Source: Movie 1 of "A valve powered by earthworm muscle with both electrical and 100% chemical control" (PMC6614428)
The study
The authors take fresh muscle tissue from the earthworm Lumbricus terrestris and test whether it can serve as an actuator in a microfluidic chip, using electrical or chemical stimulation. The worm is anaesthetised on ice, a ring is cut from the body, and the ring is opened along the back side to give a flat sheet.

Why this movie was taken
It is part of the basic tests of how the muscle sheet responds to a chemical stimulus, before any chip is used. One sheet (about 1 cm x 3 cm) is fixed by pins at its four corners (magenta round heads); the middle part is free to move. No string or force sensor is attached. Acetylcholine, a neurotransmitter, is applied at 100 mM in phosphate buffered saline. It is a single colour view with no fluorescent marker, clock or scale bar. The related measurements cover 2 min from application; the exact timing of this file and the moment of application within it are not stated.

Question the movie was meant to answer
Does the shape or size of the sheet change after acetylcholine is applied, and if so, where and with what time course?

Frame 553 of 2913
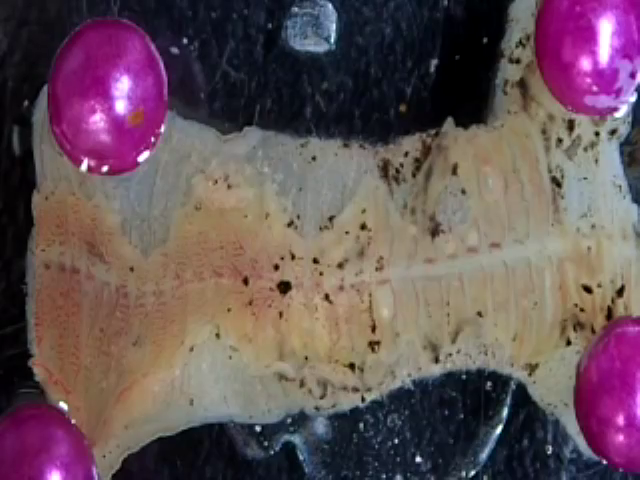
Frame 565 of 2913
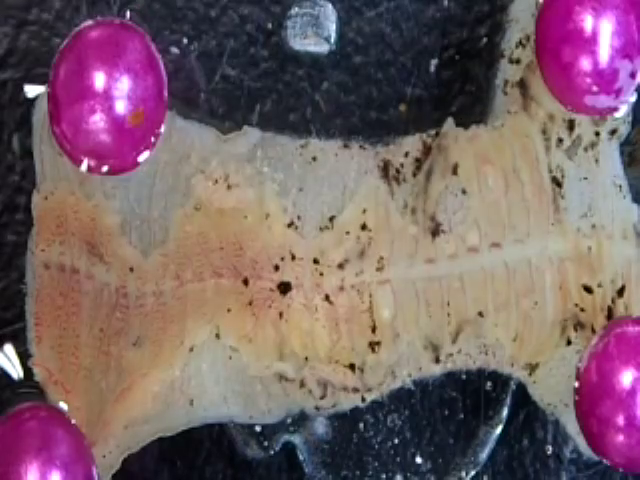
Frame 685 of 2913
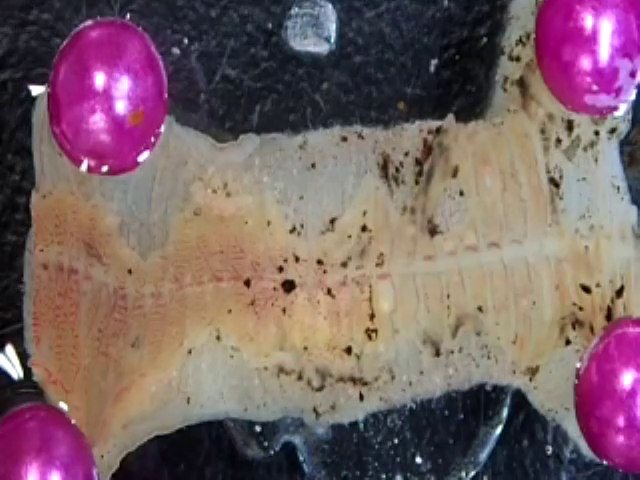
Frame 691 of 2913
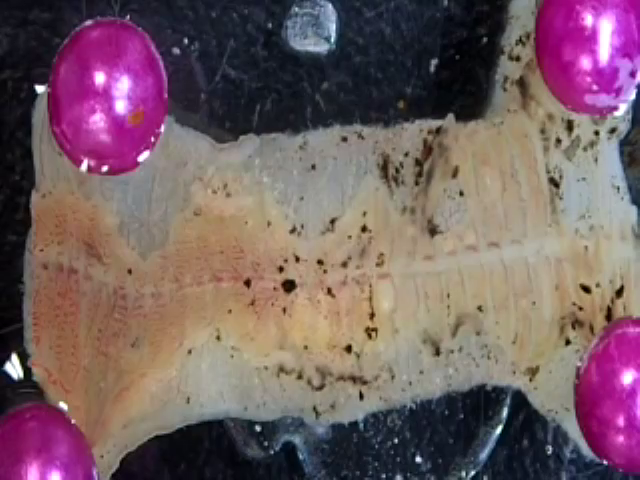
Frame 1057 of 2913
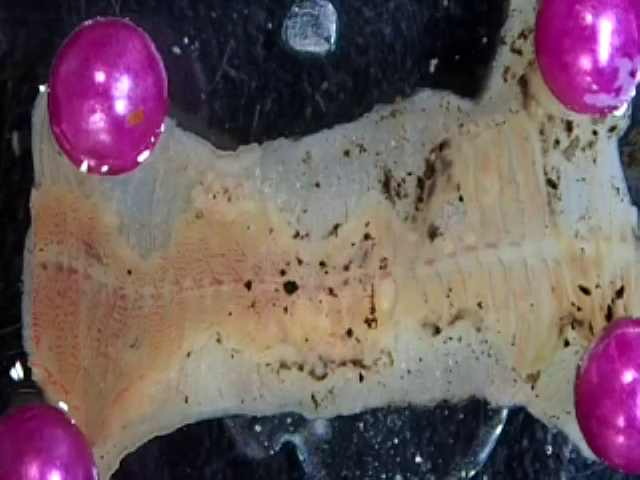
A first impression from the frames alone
The sheet returns to nearly the same curled shape and then nearly the same open shape, as if switching between two preferred states. Seen: the right-hand margins are curled with an inward notch at about 499-583, open and sloping at about 832-1580, notched again at about 1747-1830, then open from about 1996 to the end. The notched outlines and rim specks at 553 and 1777 look nearly alike, as do the open outlines at 1057 and 2059. Both openings and the re-curling pass through an almost straight margin (about 685-691, 1663 and 1913). Each change finishes within a few hundred frames, but the open state between them lasts far longer. Inference: once the ring is opened, a thin bilayer held by four pins may have two near-stable shapes, and small shifts in circular or longitudinal tone could flip it. That would make outline area a poor linear measure of drug response. The notes describe each step but not the return to matching shapes. No new liquid addition is visible before the second curl.

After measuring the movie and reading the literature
Worm sheet's edge repeats; its interior only partly
After acetylcholine, the right half of one pinned earthworm muscle sheet draws its edges in to the same outline twice and opens twice, but the tissue marks inside and the left half only partly return, so this looks more like repeated local contraction than a switch between two fixed shapes.

Limits first: this is one sheet in one movie. The tests that would settle bistability (replicates, a no-drug control, a mechanical nudge) cannot be run here, and the four other movies show only bead flow.

A flat sheet of earthworm body wall, pinned at four corners, was bathed in acetylcholine. The first reader saw the right-hand margins curl, open, curl and open again to matching outlines, and proposed two near-stable shapes.

The right-hand outline does repeat. The two notched states differ by 11 px and the two open states by 4 px, against about 31 px between notched and open. There are long rests and short transits, and pins and background stay still.

The rest repeats only partly. The left half is 22 px wider at the peak of the second notch than in the first. Of 30 pairs of marks across the nerve cord, from 11 specks, 27 have different spacing in the two notches, by a median of 8 px. Two open states late in the movie agree better, within a median of 3 px, which speaks for the reader. Before both openings the width was still drifting narrower, and changes look like simple relaxations; before the second closing a slow drift would fit a snap. Two visits cannot prove preferred states.

The better account is ordinary: repeated local contraction in a sheet with fixed ends. The left half once contracts alone. In the second event left and middle shorten and widen while the right lengthens and its margins come in. All three narrowings stop at 229-240 px, as a folding limit would give. The muscle layer and the rolling of margins are inferred.

One useful point remains, with a limit. In two of three narrowings the right outline shrinks by 19% while the inner strip widens, in 29 and 28 of 30 pairs, by medians of 21% and 13%. In the first strong contraction this fails: most usable pairs narrow with the outline. Outline width can therefore have the wrong sign for tissue strain, but not always. That supports the reader's caution about outline measures.

The source paper plots width on one mid-line. Its bump at 66-80 s is the second event, shown as widening while the right half narrows. It calls the width unstable and blames spontaneous, random motion. Fig. 5 shows only the valve. Searches found no two-state shape in this preparation.

Verdict: a real regional return, weak support for bistability, a modest measuring caution.

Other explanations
1) Mechanical bistability (first reader), about 15%. For: two-humped right width, matching right outlines, different inner width at the same outline on opening 1, closing 2 and opening 2 (168, 141, 153 px at 270 px), drift of -3.4 px per 100 frames before the second closing, and late opens with close inner spacing (median 3.3 px). Against: reversal at 289 px near frame 371 without a dwell; before 2 of 2 openings width was drifting narrower, not towards opening; changes fit single exponentials (time constants 46-112 frames, rms 0.9 px or less); inner spacing differs between notches in 27 of 30 pairs, the stated refutation criterion. Two visits in one sheet cannot establish clustering.
2) Saturation, about 10% as the sole cause and likely a part of the main account: 3 of 3 narrowings bottom out at 229-240 px, as a pin- and fold-limited minimum would give.
3) Unseen handling or a second addition near 1600, about 4%: pins and block do not move and no liquid front is seen in the frames viewed; not excluded between those frames.
4) Camera or splice artefact, <1%: the brightness jump at 556 falls inside a dwell, not at a shape change.
5) Specks sliding on the tissue: judged unlikely by eye because blotches and tissue bands move together, but not tested.

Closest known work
Nearest opened: PMC6614428 itself: same sheet; reports unstable width, force bouts and spontaneous motion. Left as new: regional opposition (right narrows while middle and left widen), return of the right outline with only partial return inside, and outline and interior changing in opposite senses in 2 of 3 narrowings, all in one sheet. PMC10722302 (opened): Lumbricus body wall synapses; mentions spontaneous muscle contractions in Eisenia (citing Csoknya 2005, not opened); no shape data. PMC6882407 (passages opened): rabbit uterus strain maps with local contraction patches, no coordination of longitudinal and circular layers; same kind of regional behaviour, different tissue, no pinned free-edged sheet. PMC11234394 and PMC10204398 (search result only): true snapping in hydrogels and flytrap devices, not muscle. Searches 20-22, 24-27, 31, 32, 34 found no two-state shapes of an opened worm body wall; they cover open titles and abstracts only, so older annelid physiology is largely unseen.

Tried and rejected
First edge detector failed at dark specks; replaced by an outside-in search, with residual spikes near x = 300, 365, 430 at 1776. An affine fit of the right half including rim points gave -3.5% transverse strain; the interior alone gave +12% at 1776, so the sign depends on whether the rim is included. My earlier headline of 29-41% inner widening came from one pair; over 30 pairs the medians are 13% and 21%. The opposite-sign rule was tested on the first contraction and failed there. Specks 63 and 19 with 63 show little change or narrowing in both notches (down to -8%). Lower-edge tracks 41 and 42 lock on background and were not used. At frame 1 specks 49 and 28 failed the back-track test (17 and 6 px) and were left out of the count. Exponential fits and drift were equivocal for the second closing.

